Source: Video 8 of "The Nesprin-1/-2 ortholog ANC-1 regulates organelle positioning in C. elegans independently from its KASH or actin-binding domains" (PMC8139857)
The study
The authors use the hyp7 syncytium, a giant multinucleate cell that makes up most of the worm's hypodermis, to ask how nuclei and other organelles are held in position. They compare live wild-type worms with worms carrying mutations in anc-1, which encodes a very large protein related to mammalian Nesprin-1 and -2.

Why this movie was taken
It is the wild-type reference for films of the microtubule network in anc-1 mutants. It shows hyp7 in a live young adult, in a single two-colour panel. Cyan is GFP::MAPH-1.1, an endogenously expressed microtubule-binding protein that marks microtubules; magenta is EMR-1::mCherry, which marks nuclear envelopes. Images were taken about every 1 s for 20 s; the printed clock runs from 0 to about 19 s. The file repeats frames, so many consecutive frames are identical. Scale bar 10 µm.

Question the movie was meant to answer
What does the microtubule network look like in wild-type hyp7, and what, if anything, do the microtubules and nuclei do over about 20 s?

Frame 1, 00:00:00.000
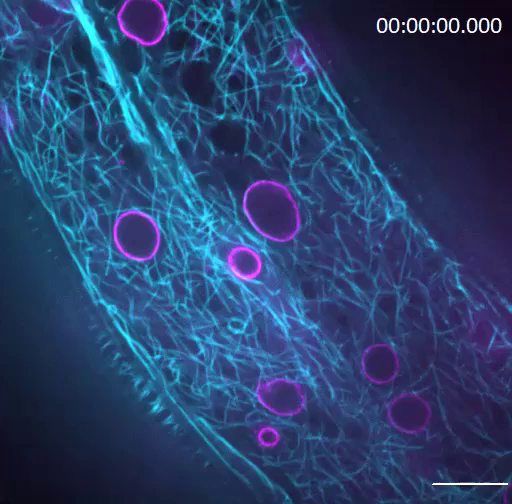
The hyp7 syncytium is one giant cell in which many nuclei share a continuous cytoplasm, so something has to keep them spaced while the worm bends and crawls. ANC-1 is known from earlier work to be needed for this: without it, hyp7 nuclei drift and cluster. As a KASH protein it can join outer nuclear membranes to SUN proteins inside the envelope. This wild-type animal sets the baseline for whether the microtubule network is itself stable while the nuclei are held in place.

At the start, MAPH-1.1 reveals a dense meshwork of curved, crossing microtubules with no single organizing centre, as described before for lateral hyp7 next to the seam (PMC7755398). Microtubules gather into long bundles along the lateral borders and in a central longitudinal band, probably the seam or a neighbouring lateral process. The small nucleus within that band may therefore not belong to hyp7. EMR-1 outlines the larger nuclei, probably hyp7's, as round to oval envelopes, well separated and not clumped. Most are smooth; the oval one next to the smallest ring has an uneven edge and hazy face, probably because the focal plane grazes it. Microtubules curve past the nuclei without an obvious cage. Dark rounded gaps in the mesh are probably organelles that exclude microtubules. One frame cannot show whether nuclei or microtubules are moving.

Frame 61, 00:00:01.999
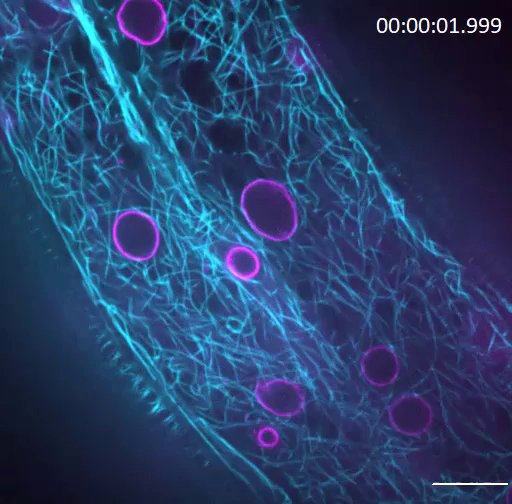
Over these two seconds hyp7 behaves like one mildly elastic sheet: its nuclei and microtubules shift slightly together. The large nucleus beside the central band, its small neighbour and a curled microtubule just past them all move about 0.2-0.3 µm in nearly the same direction. The two nuclei farther along the worm move a similarly small distance another way, so the tissue is bending or stretching slightly rather than simply sliding. A small twitch of the live animal, probably from body-wall muscle, explains this better than motors pulling on individual nuclei.

The nuclei keep their spacing and smooth EMR-1 outlines, and most of the mesh keeps the same crossings and curves. Along one lateral border, MAPH-1.1-labelled filaments change more, and a loop becomes clearer, but tissue tilting into focus could produce that as easily as microtubule growth. Two seconds is too short to exclude slow polymerization, but there is no sign of streaming or of a nucleus moving through the network.

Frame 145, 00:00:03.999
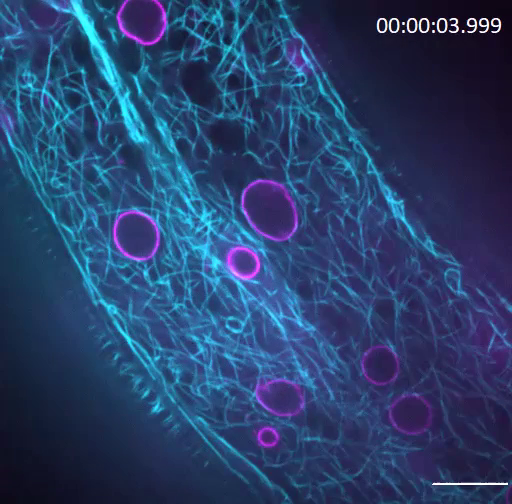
The hyp7 tissue is holding its shape, and the small twitch of the previous interval has largely died down. Most nuclei now shift by less than 0.1 µm, the two farthest along the worm by about 0.1 µm, and their EMR-1 outlines and spacing are unchanged.

The curled microtubules say the most about the mechanics. The closed ring of about 2 µm beyond the central band and the loop at the lateral border both persist. Microtubules are stiff, and a free one bent this tightly would be expected to spring straight quickly, so these are probably held by crosslinks, the cortex or crowding by neighbours.

One filament does change shape: just inside the border nearest the large oval nucleus, a filament that ran nearly straight has bowed into a kink. A microtubule pinned at both ends and pushed lengthwise, by its own growth, a motor or a small squeeze of the tissue, would buckle this way, though the movie does not show which. The nuclei nearby do not follow it. MAPH-1.1 marks the whole lattice rather than growing tips, so a tip advancing a few tenths of a micrometre could still be hidden in this mesh.

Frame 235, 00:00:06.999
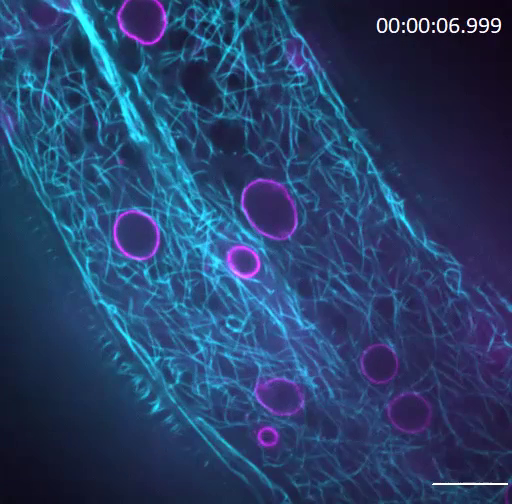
The syncytium recoils. The two nuclei farthest along the worm, which moved about 0.3 µm in the first seconds, now travel 0.2-0.25 µm back and end within 0.1 µm of where they began, together with the microtubules around them. Nuclei near the central band shift by about 0.1 µm and those at the other end hardly move. A graded movement that partly reverses, with neighbours in step, fits slight body bending that relaxes elastically; transport of single nuclei would not be expected to do this.

The microtubules now show turnover of their own. In the paired strands along the border nearest the large oval nucleus, the inner strand loses its end: the end draws back nearly 2 µm along the border, while the outer strand and the border nucleus stay put. This is probably depolymerization, because local sharpness is steady and the end retreats step by step. In a dark gap beside the band, a short microtubule starts to lengthen at about 0.2 µm/s. The filament that buckled just inside the border is now a tight hook. The ring beyond the band stays closed, and the large dark gaps keep their places.

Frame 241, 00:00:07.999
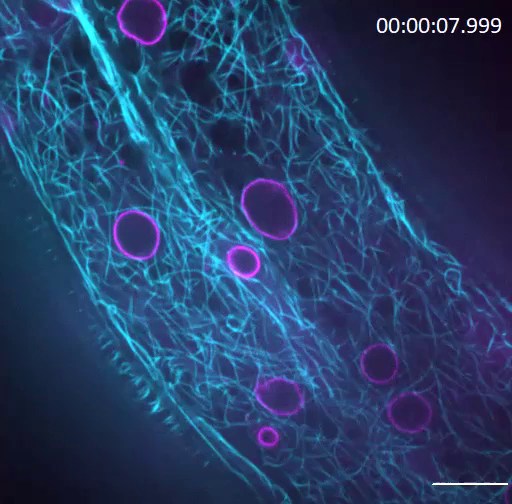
The hyp7 nuclei are essentially still over this second: the large oval nucleus, its small neighbour in the central band and the nuclei farther along the worm keep their positions to within about 0.05 µm, with unchanged EMR-1 outlines. The gentle deformation seen earlier has stopped, and the main dark gaps also stay in place.

The microtubules do not stop with it. At the border nearest the large oval nucleus, the end of the inner strand draws back about another micrometre, so a clear gap now separates it from the remnant it left behind. With the tissue at rest, a body twitch cannot explain this; loss of tubulin from the end can. The short microtubule in the dark gap beside the band keeps lengthening slowly.

The ring beyond the central band begins to open as its upper arc thins, either because that part of the filament is being lost or because it bends out of the focal plane. The rounded loop just inside the border, about 2 µm across, was already there and persists. Microtubule ends can thus change by a micrometre in a second without carrying any nucleus with them.

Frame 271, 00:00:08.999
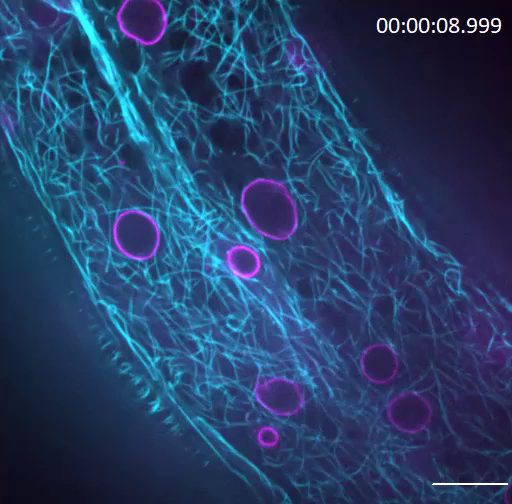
A microtubule switches from growth to shrinkage beside a resting nucleus. The straight filament that passes along the border side of the nucleus across the band from the large oval one had been creeping forward by a few tenths of a micrometre; its end now draws back about 1 µm in this second. Slow advance followed by sudden, much faster retreat along an unchanged track is the pattern of dynamic instability, and a focal change would be expected to blur its neighbours too. The nucleus itself moves by less than about 0.05 µm, so the retreating end is neither pulling nor releasing it.

At the opposite border the inner strand's end retreats about another micrometre, leaving a gap of several micrometres behind it.

The rest of hyp7 is quiet. All nuclei hold their positions to within about 0.1 µm, most crossings in the MAPH-1.1 mesh persist, and the border loop keeps its form. The lack of residual nuclear drift is what anchored nuclei would show, but one quiet second cannot identify the anchor or show that it would hold under load.

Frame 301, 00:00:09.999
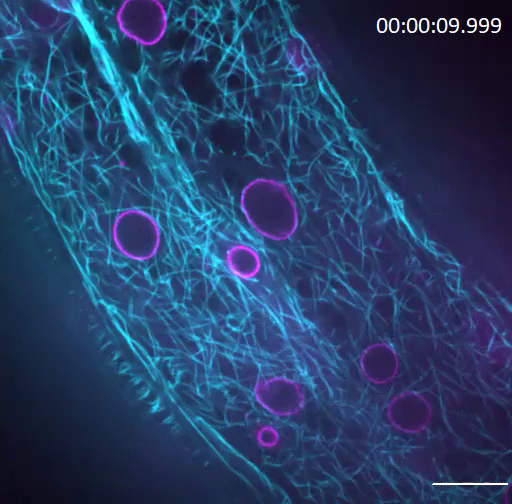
Two microtubule ends keep shrinking while the hyp7 syncytium stays at rest. The straight filament beside the nucleus across the band loses about another micrometre, and the inner strand at the opposite border draws back by roughly as much. Both ends move along the track the filament already occupied, at about 1 µm/s, which is in the usual range for depolymerizing microtubules. By contrast, the short microtubule in the dark gap beside the band still lengthens slowly, so growth and fast shrinkage go on side by side in the same cytoplasm.

The nuclei remain in register with the rest of the mesh. EMR-1 outlines keep their positions and shapes, and the microtubule arching over the nucleus across the band still crosses the same side of the envelope without visibly pushing it.

Among the curved filaments, the older border loop looks flatter and more angular, and the buckled hook just inside the opposite part of that border is relaxing. The ring beyond the band is more open than before, not closed. These changes stay local: neighbouring bundles and nuclei do not follow.

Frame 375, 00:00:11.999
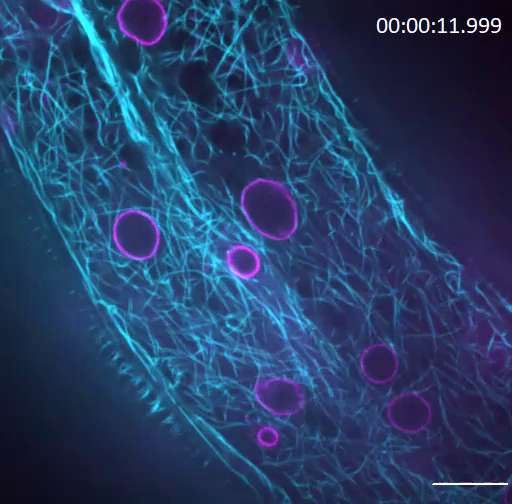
The straight microtubule beside the nucleus across the band finishes its retreat. Its end shrinks back another micrometre or so to the point where it crosses other filaments and is then lost among them; about 4 µm has gone in some 4 s. The nucleus next to it moves by less than 0.1 µm and keeps its EMR-1 outline, so losing a microtubule that ran along its flank does not visibly release it. That argues against this one filament being a needed tether, though many others remain.

At the opposite border, the inner strand has nearly stopped shrinking. A pause where it meets brighter, thicker signal fits support from neighbouring microtubules in the bundle, but this is a guess. The short microtubule in the dark gap has grown to roughly three times its early length. The hook just inside the border has straightened into a smooth filament, as a buckled microtubule would when the push on it ends.

The ring beyond the band stays open on one side. The band's bundles, the large dark gaps and the rest of the mesh hold their places, so the network as a whole persists while individual members turn over.

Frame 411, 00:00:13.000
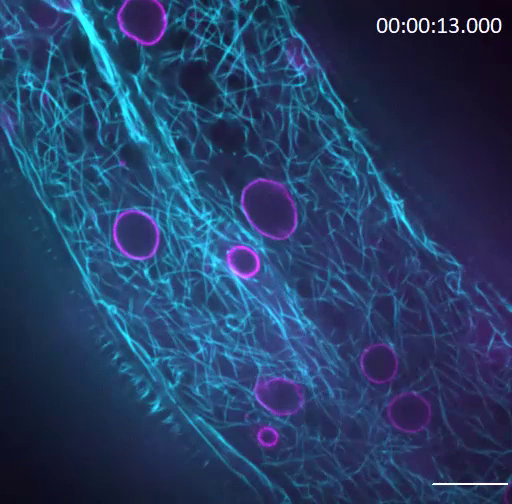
The hyp7 syncytium stays quiet for another second. Its nuclei move by less than about 0.1 µm, and the central bundles and most crossings in the MAPH-1.1 mesh stay in register with them, so the rest that began around 8 s continues without detectable nuclear drift.

The edge of the dark gap beside the large oval nucleus is just as stable. The short curved microtubules along it and two small MAPH-1.1 spots keep their places. The spots are probably filaments seen nearly end-on or short fragments; if they were cargo or sliding pieces driven by a motor at typical speeds of around 1 µm/s, they should have moved visibly.

Microtubule turnover is less conspicuous now. The shrunken straight filament beside the nucleus across the band does not regrow, and the inner border strand holds its new end. In the mesh on the far side of the band from the oval nucleus, a fine side branch off a long filament is lengthening slowly, by only about 0.2 µm in this second. At that pace growth is easy to miss between neighbouring images, whereas a micrometre of shrinkage stands out. The ring beyond the band remains open.

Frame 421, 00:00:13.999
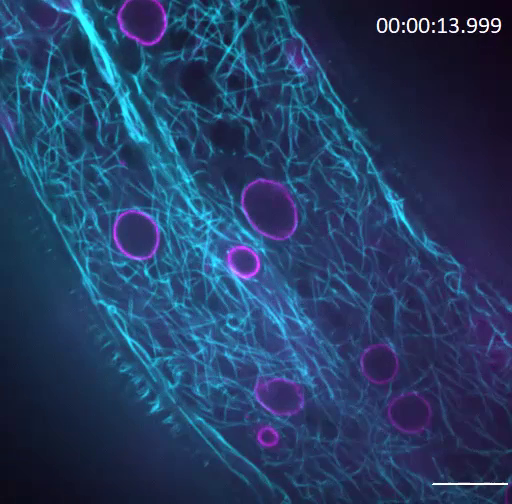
The hyp7 syncytium stays quiet for another second. Its nuclei move by no more than about 0.1 µm, and the MAPH-1.1-labelled bundles and most mesh crossings stay in register with them. The uneven oval nucleus next to the smallest ring also keeps its shape, so nothing is visibly deforming it. The ring beyond the central band is still open on one side, and the older border loop keeps its place.

A more ordered set of microtubules also holds still: short filaments spaced roughly 2 µm apart just outside one lateral bundle. In larval hyp7, MAPH-1.1 marks orderly circumferential bundles over the body-wall muscles and a mesh in the lateral parts (PMC7755398), so these are probably the circumferential bundles seen where the body surface curves away. If so, the lateral bundle lies near the boundary between the two arrangements. Their constant spacing argues against local muscle shortening in this interval, which fits the stillness of the nuclei.

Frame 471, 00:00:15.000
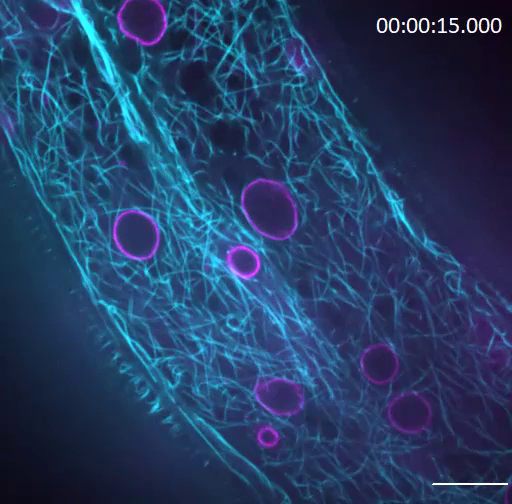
A short microtubule bridging two longer ones disappears while the hyp7 nuclei stay still. In the mesh on the far side of the band from the oval nucleus, a straight filament closes a small triangle with its neighbours; over this second about 1.5 µm of it goes, leaving a bright end at the junction on one side. It shortens from one end along its own line, so rapid depolymerization explains it better than sliding or bending. The filaments it joined do not spring apart, so this bridge was carrying little visible load.

Along the lateral border beside the nucleus across the band, the long border filament also thins at one point next to a brighter stretch, although it can still be followed across.

Elsewhere the network is steady. Nuclei move by less than about 0.1 µm, and the bundles, the dark gaps and the two small spots beside the oval nucleus remain in register with them. A long, thin microtubule, or several joined end to end, runs almost straight for several micrometres from a dark gap toward the opposite border. A long microtubule under strong compression would be expected to buckle, so the nearby curls probably reflect local constraints rather than squeezing of the whole network.

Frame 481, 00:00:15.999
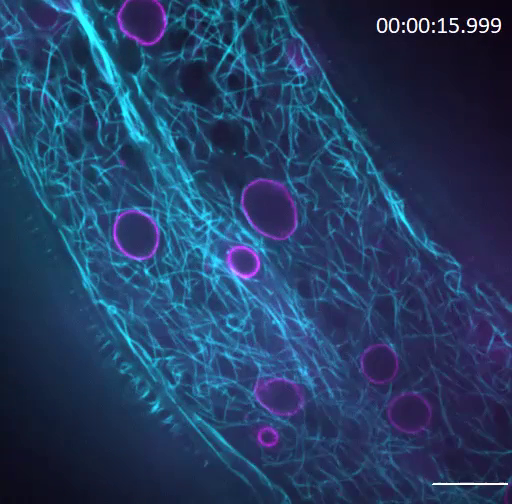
A long microtubule, or thin bundle, at the lateral border comes apart. Beside the nucleus across the band from the oval one, the border filament that ran unbroken now has a gap of about 1 µm with a sharp end on each side. Two processes could make it: a severing event, or shrinkage of one of two microtubules that overlapped at the brighter stretch beside the gap. The body is still and the filament is sharp on both sides of the gap, so a focal change is less likely. The last of the short bridging filament in the nearby mesh has also gone.

The nuclei do not respond. The nucleus closest to the break moves by less than 0.05 µm, and the others by less than about 0.1 µm. If this border filament were pulling on that nucleus, breaking it should have let the nucleus shift.

The small nucleus in the central band sits among longitudinal microtubules that pass close along its envelope and fan out beyond it. Both keep their places, so there is no sign of the bundle dragging or squeezing it. If the band is seam, as suspected, this nucleus lies in a separate syncytium and says little about anchoring in hyp7.

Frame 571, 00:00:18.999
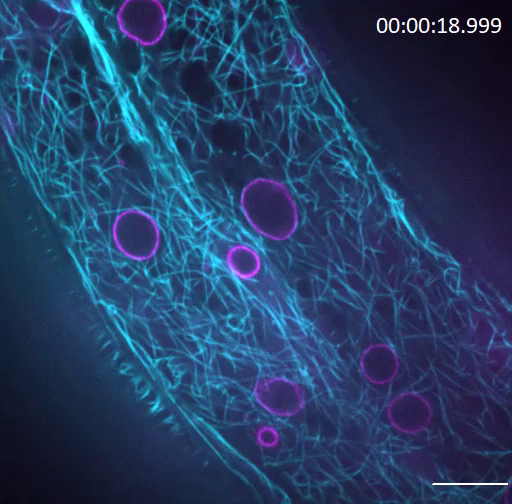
The broken border filament shrinks from one side only. Beside the nucleus across the band, the gap widens from about 1 to about 4 µm in three seconds: one end draws back at roughly 1 µm/s, while the end facing it stays within about 0.1-0.2 µm of its place. Shrinkage of one end beside a stable one is what the opposite polarity of microtubule ends predicts, with an exposed plus end depolymerizing and a capped or minus end holding, although MAPH-1.1 does not show which end is which. The movement is too orderly, and the border too steady in sharpness, for surface curvature or focus to explain it.

At the opposite border, the inner strand loses another stretch and its remaining end frays. In the mesh, the slow side branch keeps lengthening.

The nuclei ignore all of this. They move by less than about 0.1 µm and keep their spacing, in register with the central bundles, dark gaps and small spots. Overall, wild-type hyp7 keeps its mesh in place while individual microtubules grow and shrink, and nuclei stay put. That fits anchored nuclei, though the small movements here barely test the anchorage, and ANC-1's role must come from the mutant comparison.

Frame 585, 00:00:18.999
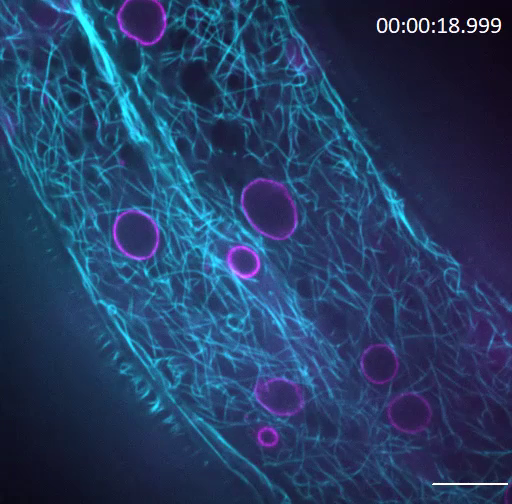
This image repeats the same time point, so the unchanged nuclei and microtubules add no further evidence for stability. The hyp7 record ends at about 19 s.

The held view does help with the identity of the central band. Just beyond its small nucleus, a wedge of diffuse signal lies between fairly straight edges, with longitudinal microtubules along them, and it stands out from the cytoplasm on either side. In a shared cytoplasm, freely diffusing protein should even out, so this fits a separate cell, probably seam, although out-of-focus signal from a thicker region could look similar. If it is seam, its small nucleus should be left out when judging hyp7 anchorage. The larger nuclei on either side remain the useful baseline: well spaced and nearly still over 20 s, apart from slight early shifts shared with the tissue.

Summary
Hyp7 is a single giant cell that must keep its many nuclei spaced while the body flexes. In this wild-type worm, MAPH-1.1 shows a dense mesh of curved, crossing microtubules with no single organizing centre, plus longitudinal bundles in a central band (probably seam) and along the lateral borders. EMR-1 outlines well-separated nuclei, with no obvious microtubule cage around the large ones.

From 0 to about 7 s, the tissue deforms slightly and partly recoils. The large oval nucleus beside the band ends about 0.35 µm from its start; two nuclei farther along the worm move about 0.3 µm and then return to within 0.1 µm, each in step with nearby microtubules. This is probably a small body movement rather than transport of single nuclei. From about 8 to 19 s, nuclei move no more than about 0.1 µm.

The mesh as a whole persists, but individual microtubules turn over. From about 5 s the inner strand at one border shrinks by about 4 µm, then pauses. From 8 to 12 s a straight microtubule beside one large nucleus loses about 4 µm. Near 16 s a filament at the other border breaks, and one end retreats about 1 µm/s. A few others grow at about 0.2 µm/s. None of this visibly moves a nucleus.

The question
The movie answers the descriptive question clearly for this one animal, in this focal plane. Wild-type hyp7 has an extensive microtubule mesh whose overall layout lasts 20 s, and its nuclei stay spaced. Single microtubules are dynamic: compare 7.999 with 11.999 s for the straight filament beside the nucleus, and 15.000 with 18.999 s for the broken border filament. The fast retreats follow each filament's own track while local sharpness stays steady, so focus is an unlikely cause.

It does not show what anchors the nuclei. They stay put when nearby microtubules shrink, which argues against those particular filaments as essential tethers, but most of the network remains and there is little strain. In one of the paper's anc-1 mutant films, nuclei lie in touching chains, unlike here, but ANC-1's mechanism, and whether microtubules contribute, need other tests.

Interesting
1. Slow growth and fast shrinkage occur side by side in one cytoplasm, as in dynamic instability. I am confident of the retreats, and fairly confident of the slow growth. A plus-end marker such as EBP-2 with MAPH-1.1 would confirm which ends grow.

2. The border filament breaks and shrinks from one side only (15.000 to 18.999 s). It may have been severed, or two overlapping microtubules may have parted as one shrank. I am confident of the gap, but not of its cause. Laser cutting and a minus-end marker such as PTRN-1 would help.

3. Short filaments about 2 µm apart sit just outside one lateral bundle throughout. They are probably circumferential bundles over body-wall muscle (compare PMC7755398). I am moderately confident; a muscle or hemidesmosome marker, with z-stacks, could test this.

4. The smallest EMR-1 ring, about 2.2 µm across, keeps its place beside a much larger nucleus. It could belong to another cell, such as a neuron, or be a large nucleus cut near its edge. I am unsure. Z-stacks and a hyp7 membrane marker would tell.

